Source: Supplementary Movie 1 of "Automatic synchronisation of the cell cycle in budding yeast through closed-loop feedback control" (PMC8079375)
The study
The authors grow engineered Saccharomyces cerevisiae in a microfluidic chamber that holds cells in a monolayer, switch the medium between methionine-rich (+MET) and methionine-depleted (-MET), and follow cell cycle phase by microscopy.

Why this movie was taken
It is part of the basic characterisation of the strain the authors call "non-cycling": the G1 cyclin genes CLN1, CLN2 and CLN3 are deleted and one CLN2 copy is driven by the methionine-repressible MET3 promoter. Here the medium is -MET, with no control pulses. Top left: phase contrast. Top right: fluorescent reporter (shown in cyan), YFP made from the CLN2 promoter, designed to peak in late G1. Plots below, against time in minutes: mean fluorescence (a.u.); budding index (B.I., percentage of cells estimated from YFP to be in S-G2-M); input medium. Images every 2 min, 40x objective; time axis 0-1000 min. No scale bar.

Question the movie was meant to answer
How do cell number, reporter signal in individual cells, and the population averages behave over time in methionine-depleted medium?

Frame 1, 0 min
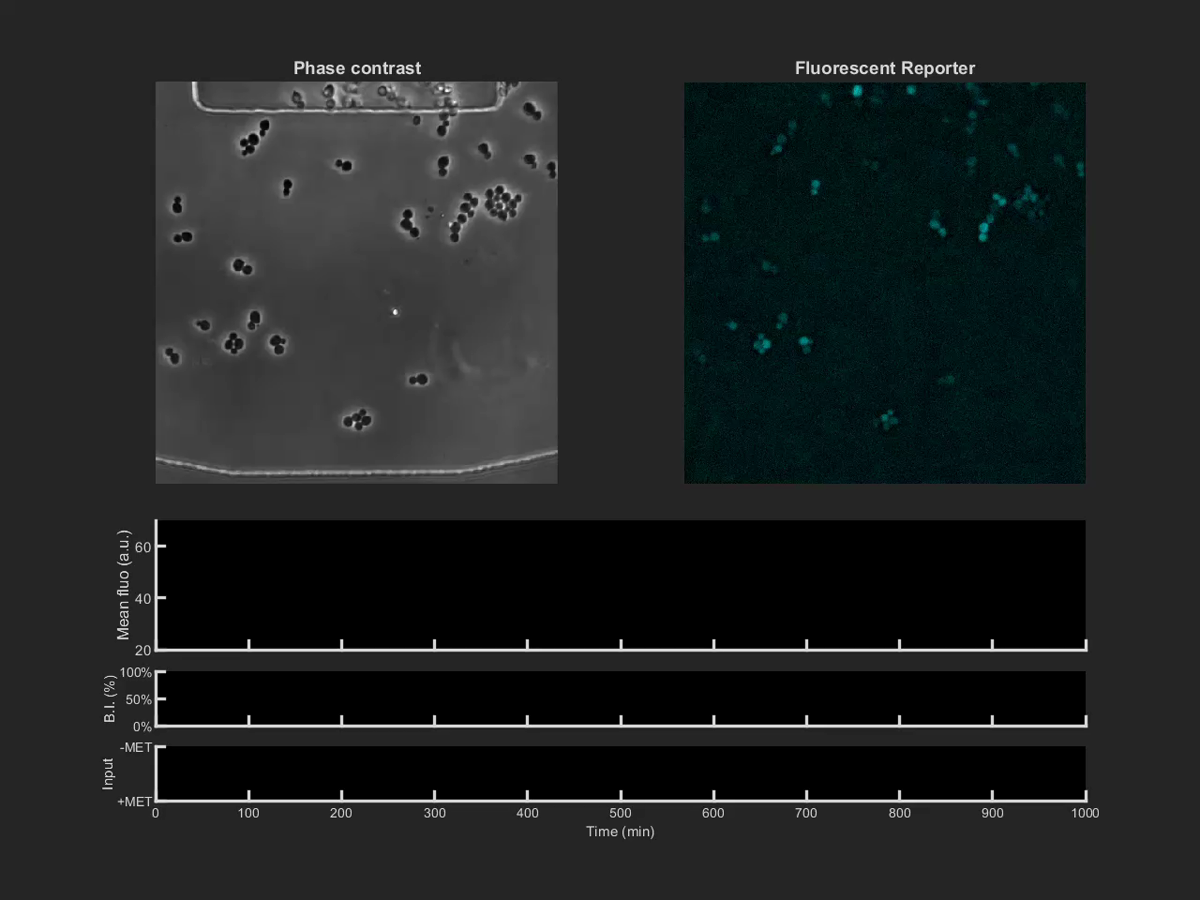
These budding yeast depend on a single G1 cyclin source, Cln2 made from the MET3 promoter, because CLN1, CLN2 and CLN3 have been deleted from their normal loci. In wild-type yeast, Cln3-Cdk1 helps relieve Whi5 repression of the transcription factor SBF. SBF then switches on CLN1 and CLN2, and their products reinforce this switch, trigger budding and promote Sic1 destruction, so S phase can begin. Here methionine controls that step: with methionine, cells should lack Cln2 and stop in unbudded G1; without it, Cln2 is made throughout the cycle and cells should pass Start. The YFP reporter still reads CLN2 promoter activity, so it should pulse in each cell's late G1. The experiment asks whether constant Cln2 supply sustains proliferation, and whether cells, left without a timing cue, stay out of step.

At the start, the population is sparse and appears to be in mixed cycle phases. Many cells sit as large-and-small pairs, consistent with mothers carrying buds, while a few form small clusters, probably recent relatives. YFP differs markedly between neighbours, bright in some and near background in others, which suggests asynchrony, although differences in inherited YFP could contribute. The plots are still empty, so no population trend can yet be read.

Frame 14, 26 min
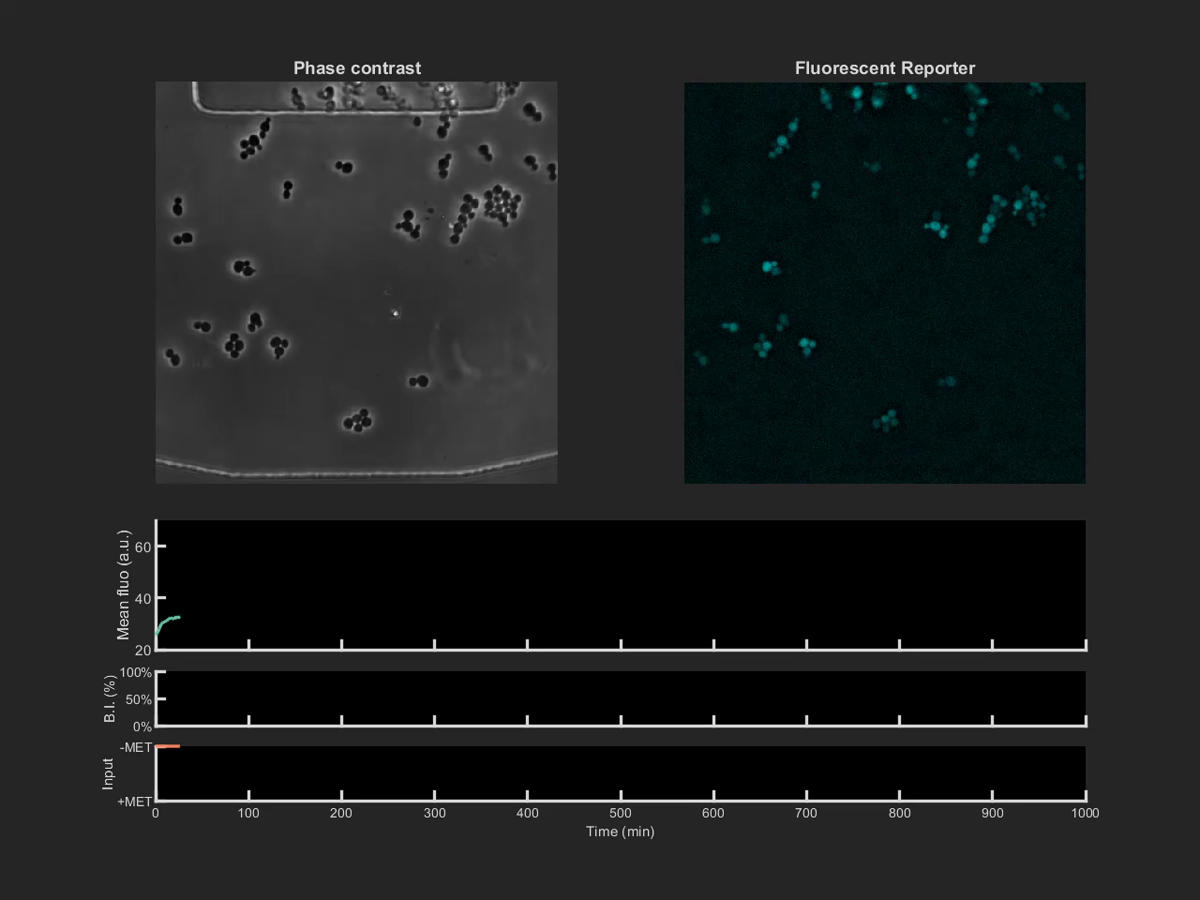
Some cells are now passing Start while others are leaving their late-G1 pulse. In the isolated pair left of centre, YFP climbs from near background to among the brightest in the field as small new buds appear on the pair. This order fits Cln2-Cdk1 activating SBF, which fires the CLN2 promoter, and also driving polarised growth at the bud site. Small buds also emerge in the group left of the large cluster and in one of the lower-left groups.

Meanwhile, a pair in the upper left and the lower end of the chain beside the large cluster have dimmed, probably as the promoter shuts off and YFP is degraded or diluted. Such opposite changes support asynchrony.

Mean YFP nevertheless rises from about 26 to 32, mostly within 10 minutes, then flattens. A subset entering late G1 together could explain this, as could early focus or illumination settling. The medium stays -MET, and no budding index is plotted yet.

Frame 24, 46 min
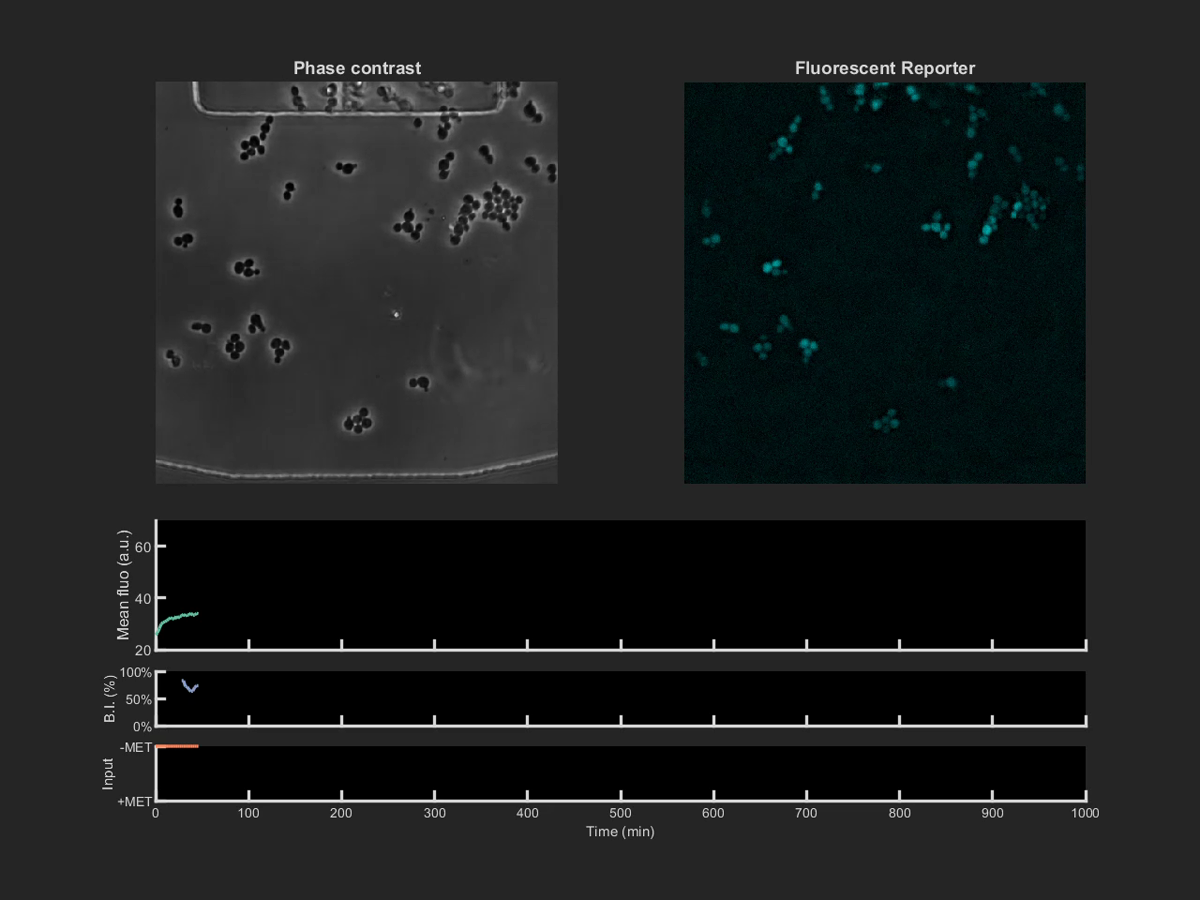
Start and bud growth continue in different cells at different times, as expected when Cln2 is supplied constantly and the medium gives no timing signal. In the isolated pair left of centre, the buds that emerged earlier have enlarged, so these cells have moved beyond Start, although YFP is still bright in one, probably because the protein outlasts promoter firing. The pair above the bottom cluster now carries a new small bud and its YFP has risen modestly, while the four-cell group at lower left has dimmed. The lower part of the chain beside the large cluster is bright again, so its earlier dimming may have been only a brief fluctuation.

Mean YFP creeps from about 32 to 34, since these opposing changes largely cancel. The first budding index values fall from above 80% to about 65%, then recover to near 75%. Most cells are therefore estimated to be in S-G2-M, which fits a short G1 under steady Cln2. The dip could reflect several divisions, but a YFP-based estimate with little history and few cells may be unreliable.

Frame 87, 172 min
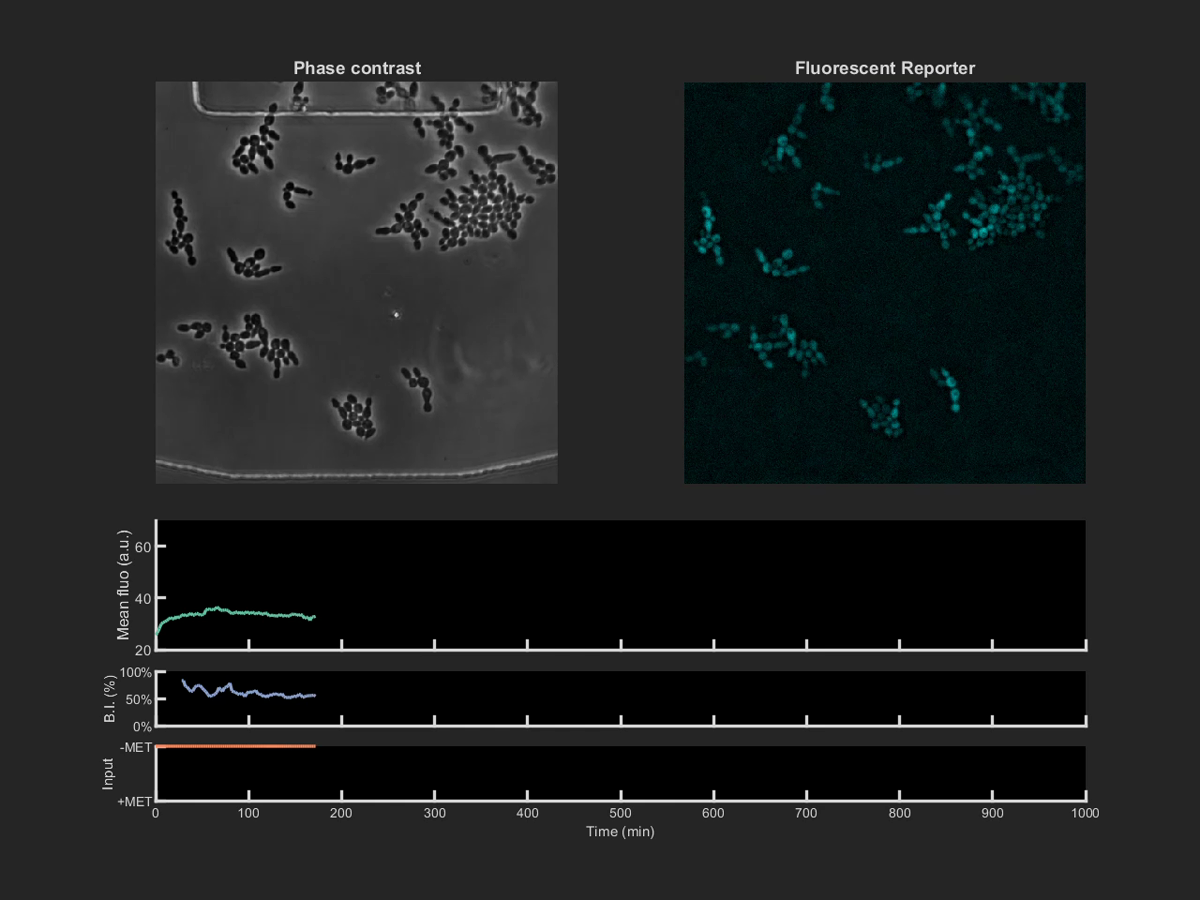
The population keeps proliferating on constant Cln2, and its new buds have become elongated. Most groups have at least roughly doubled. The chain and neighbouring cluster have merged into one colony, while round cells elsewhere now carry long buds in branched groups. This shape fits excess Cln2-Cdk1: in other work, G1 cyclins keep growth aimed at the bud tip until Clb-Cdk1 makes it even all round. Slowed mitotic entry, or a response to methionine-poor medium, could also contribute.

YFP pulses remain out of step. The group left of centre stays bright until about 130-140 min and then fades. The group above the bottom cluster instead gives a modest pulse at about 70-100 min, dims by 115 min and brightens strongly by 152 min, so its cells fire the CLN2 promoter twice about 75 min apart; the left-edge chain brightens by 172 min.

Mean YFP peaks near 36 around 65 min and drifts to about 32-33. Budding index swings between roughly 55 and 77%, then settles near 55% as numbers grow. This probably reflects better averaging or loss of chance early synchrony, and makes the earlier, higher estimates look unrepresentative.

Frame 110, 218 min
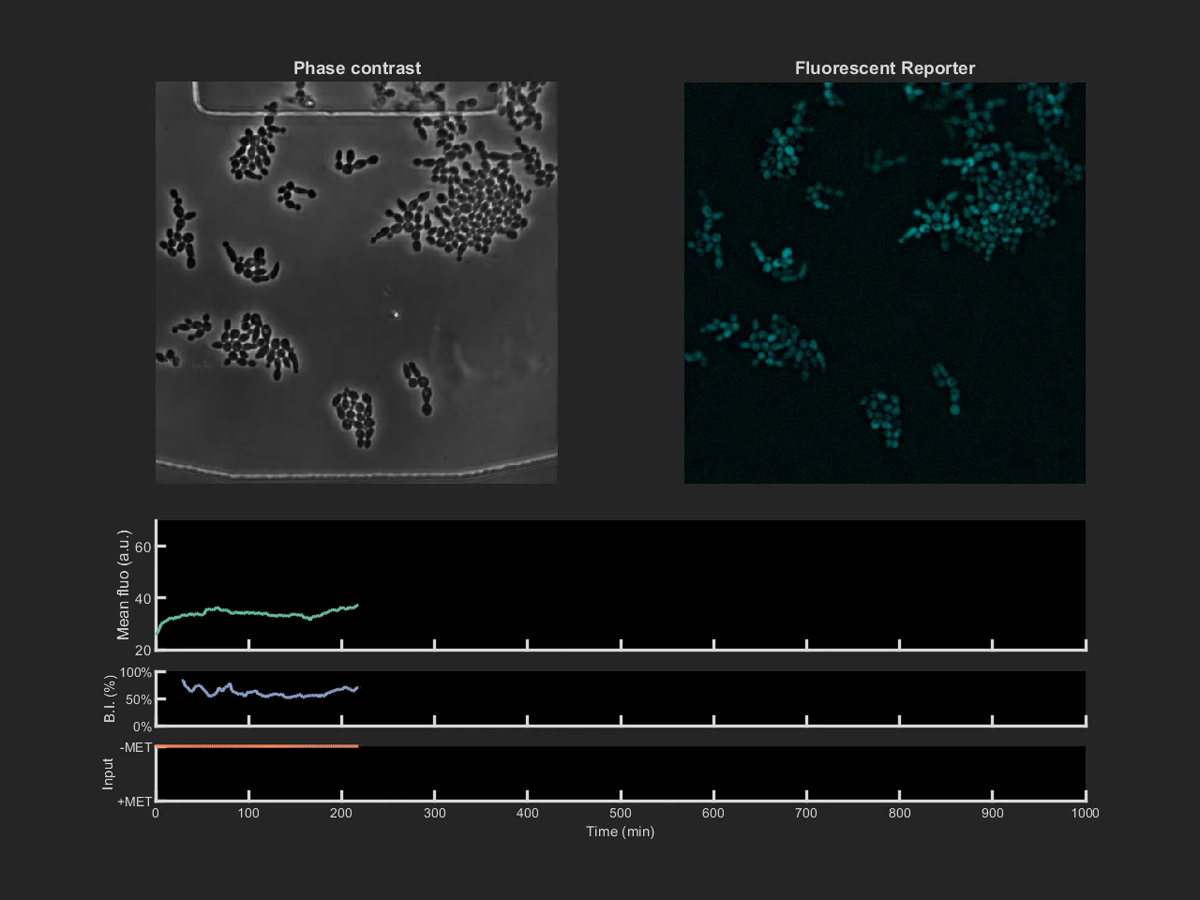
The population keeps growing on constant Cln2, but unevenly. The large colony gains cells and meets the branched group beside it, and the upper-left and bottom clusters fill in. By contrast, the small upper-middle group of long-budded cells gains few if any cells, and its YFP falls to about half the population average. It was close to average at about 150 min, so its cells are probably between CLN2 promoter pulses, although a delay before Start is also possible.

CLN2 promoter pulses still come at different times. The left-edge chain and the group above the bottom cluster are bright until about 188 min and then dim; a few upper-left cells peak around 188-196 min, while the group left of centre brightens from about 196 min.

Even so, mean YFP climbs from about 32 to 37 and budding index from 55 to 70%. The expanding colony, with many cells perhaps in similar phases, could drive both, though budding index is itself YFP-derived. My earlier suggestion that budding index had settled near 55% was premature.

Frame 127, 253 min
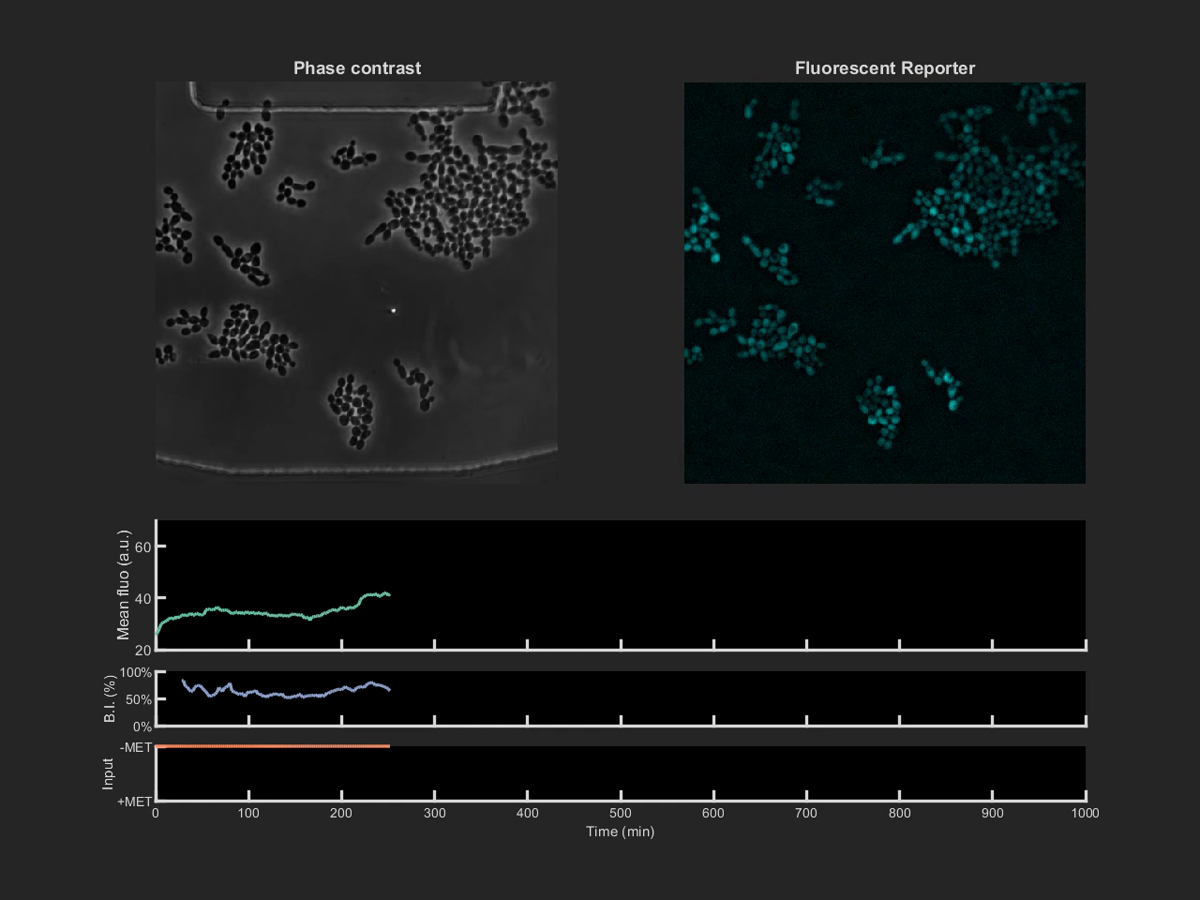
Constant Cln2 is now giving repeated rounds of Start. The left-edge group and the group above the bottom cluster, both bright until about 188 min and then dim, brighten again by 246-253 min. Measured from one peak to the next, that suggests a cycle of very roughly 80-95 min, although sister cells may be contributing different pulses. The group left of centre fades over the same period, and within the large colony a few very bright cells sit among dim neighbours, so phases remain mixed. Related cells within a small group tend to brighten together, probably because they inherit similar timing at division.

The long cells above the bottom cluster swing apart from about 240 min, probably hinging where mother and daughter have divided and the septum has loosened. The upper-middle group regains some YFP and puts out new buds from about 240 min, so its dim spell fits the gap between two pulses, not an arrest.

Mean YFP steps from 37 to about 41 by 230 min and plateaus; because the phase image shifts and changes focus at 220 min, refocusing may contribute. Budding index peaks near 80% and falls to about 66%, consistent with a partly aligned subset dividing into G1.

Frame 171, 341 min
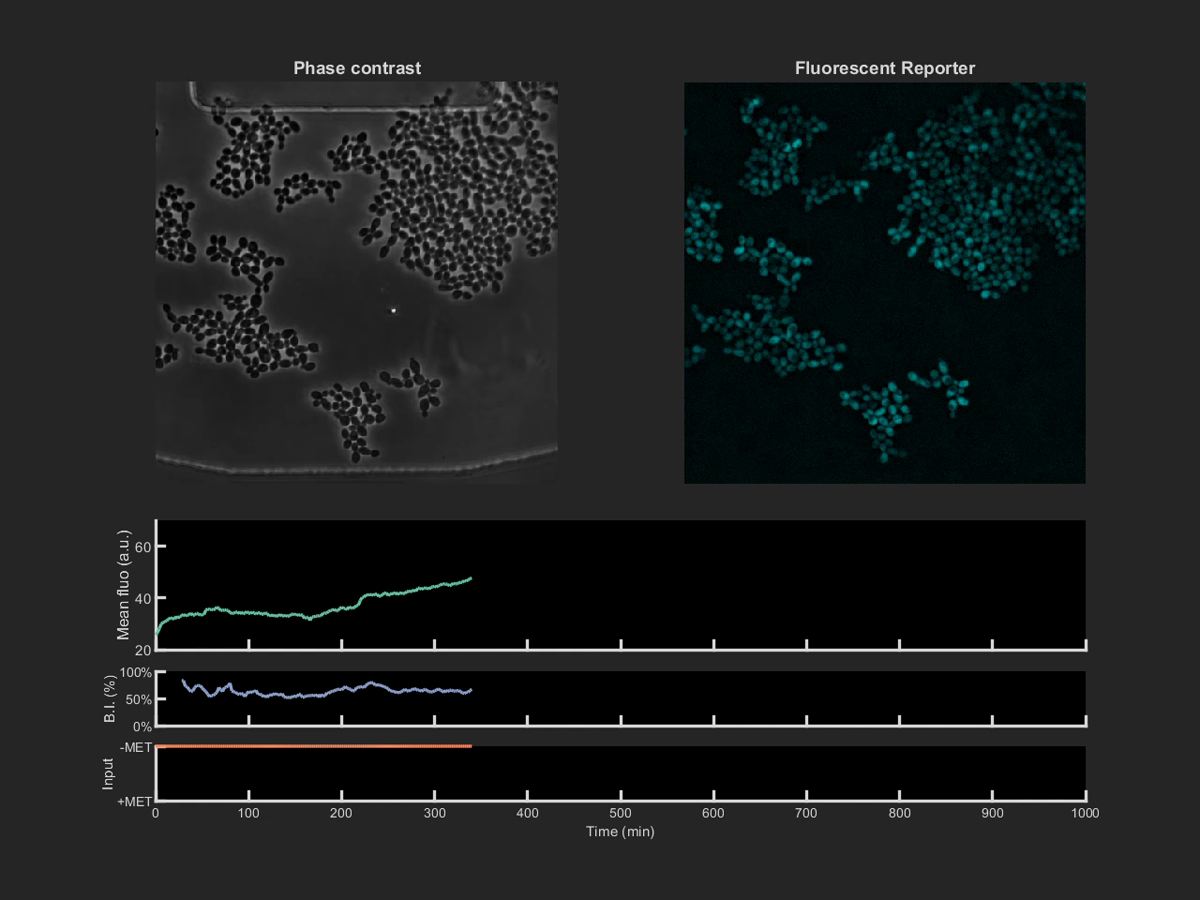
The population keeps multiplying on constant Cln2, with visible cell bodies rising from roughly 270 to 445, about 1.7-fold in 88 min. The large colony nearly doubles its area and reaches the neighbouring upper-middle group, the left-of-centre group touches the lower-left cluster, and both small upper-middle groups clearly gain cells.

CLN2 promoter pulses recur in staggered fashion. The left-edge group and the group above the bottom cluster, bright around 253-267 min, dim and then brighten again by 327-341 min, which supports a cycle of very roughly 90 min. The left-of-centre group is instead dim at about 270-283 min and bright by about 311 min, about 100 min after its previous rise. With no external cue, each lineage probably keeps its own timing.

Mean YFP climbs steadily from about 41 to 47, while budding index stays near 65% apart from a brief dip to about 60% near 330 min. A larger S-G2-M fraction therefore does not readily explain this rise. Higher YFP per cell is possible, as is stray light between crowded cells. The steadier budding index fits averaging over many unsynchronised cells.

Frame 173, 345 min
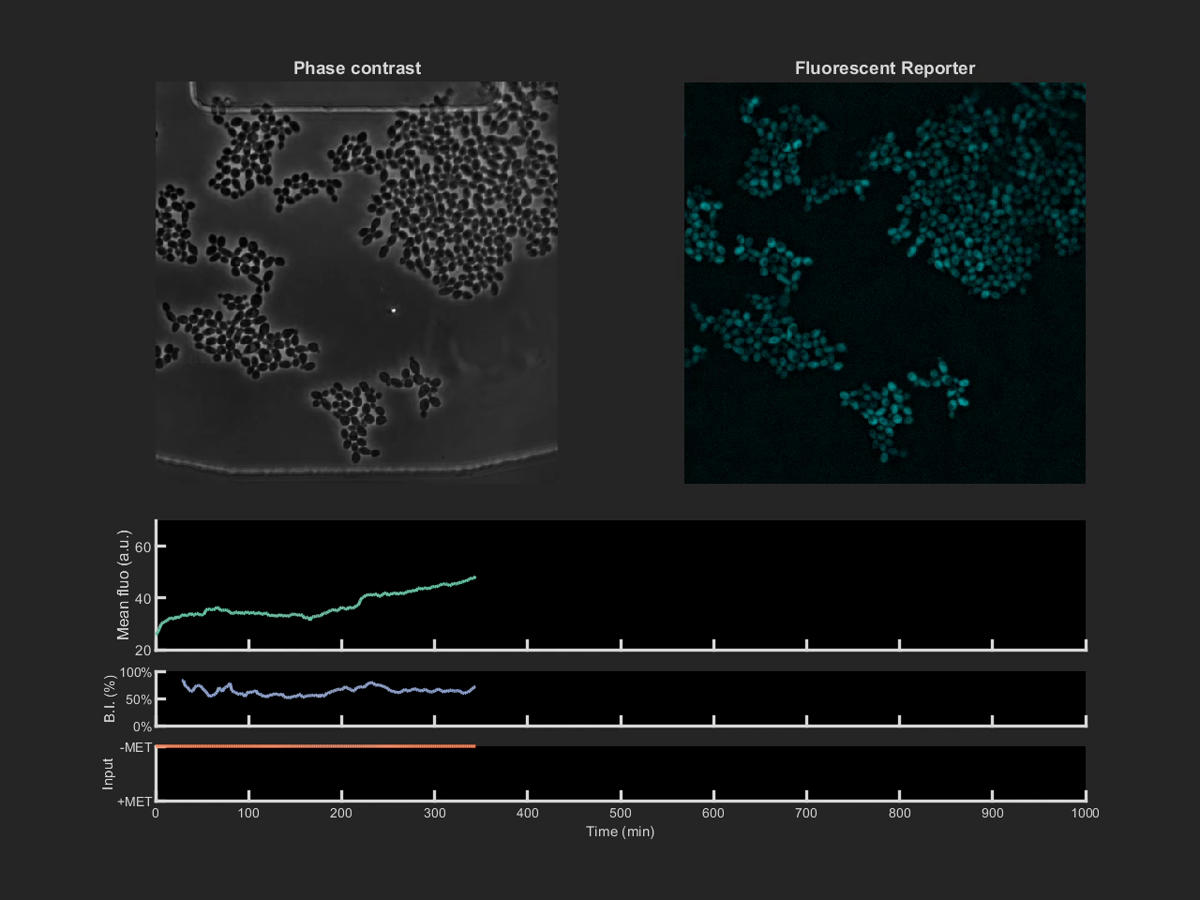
Over these four minutes the population barely changes: constant Cln2 continues to support growth, but the interval is a small fraction of the roughly 90 min cycle, so no clear new buds or separations appear. The same cells stay bright beside dim neighbours, so their CLN2 promoter phases remain mixed.

All cells seem to lose YFP at 343 min and regain it by 345 min, but this is display rescaling to a bright speck in that single frame, since mean YFP continues smoothly from about 47 to 48. YFP turnover and resynthesis could not plausibly be so fast in every cell at once. Each group's pulses persist when compared with the average cell in the same frame, so they are not produced by this rescaling.

Budding index rises from about 66 to 72%. A small subset may be passing Start together, but without matching new buds this could equally be fluctuation in the YFP-based estimate.

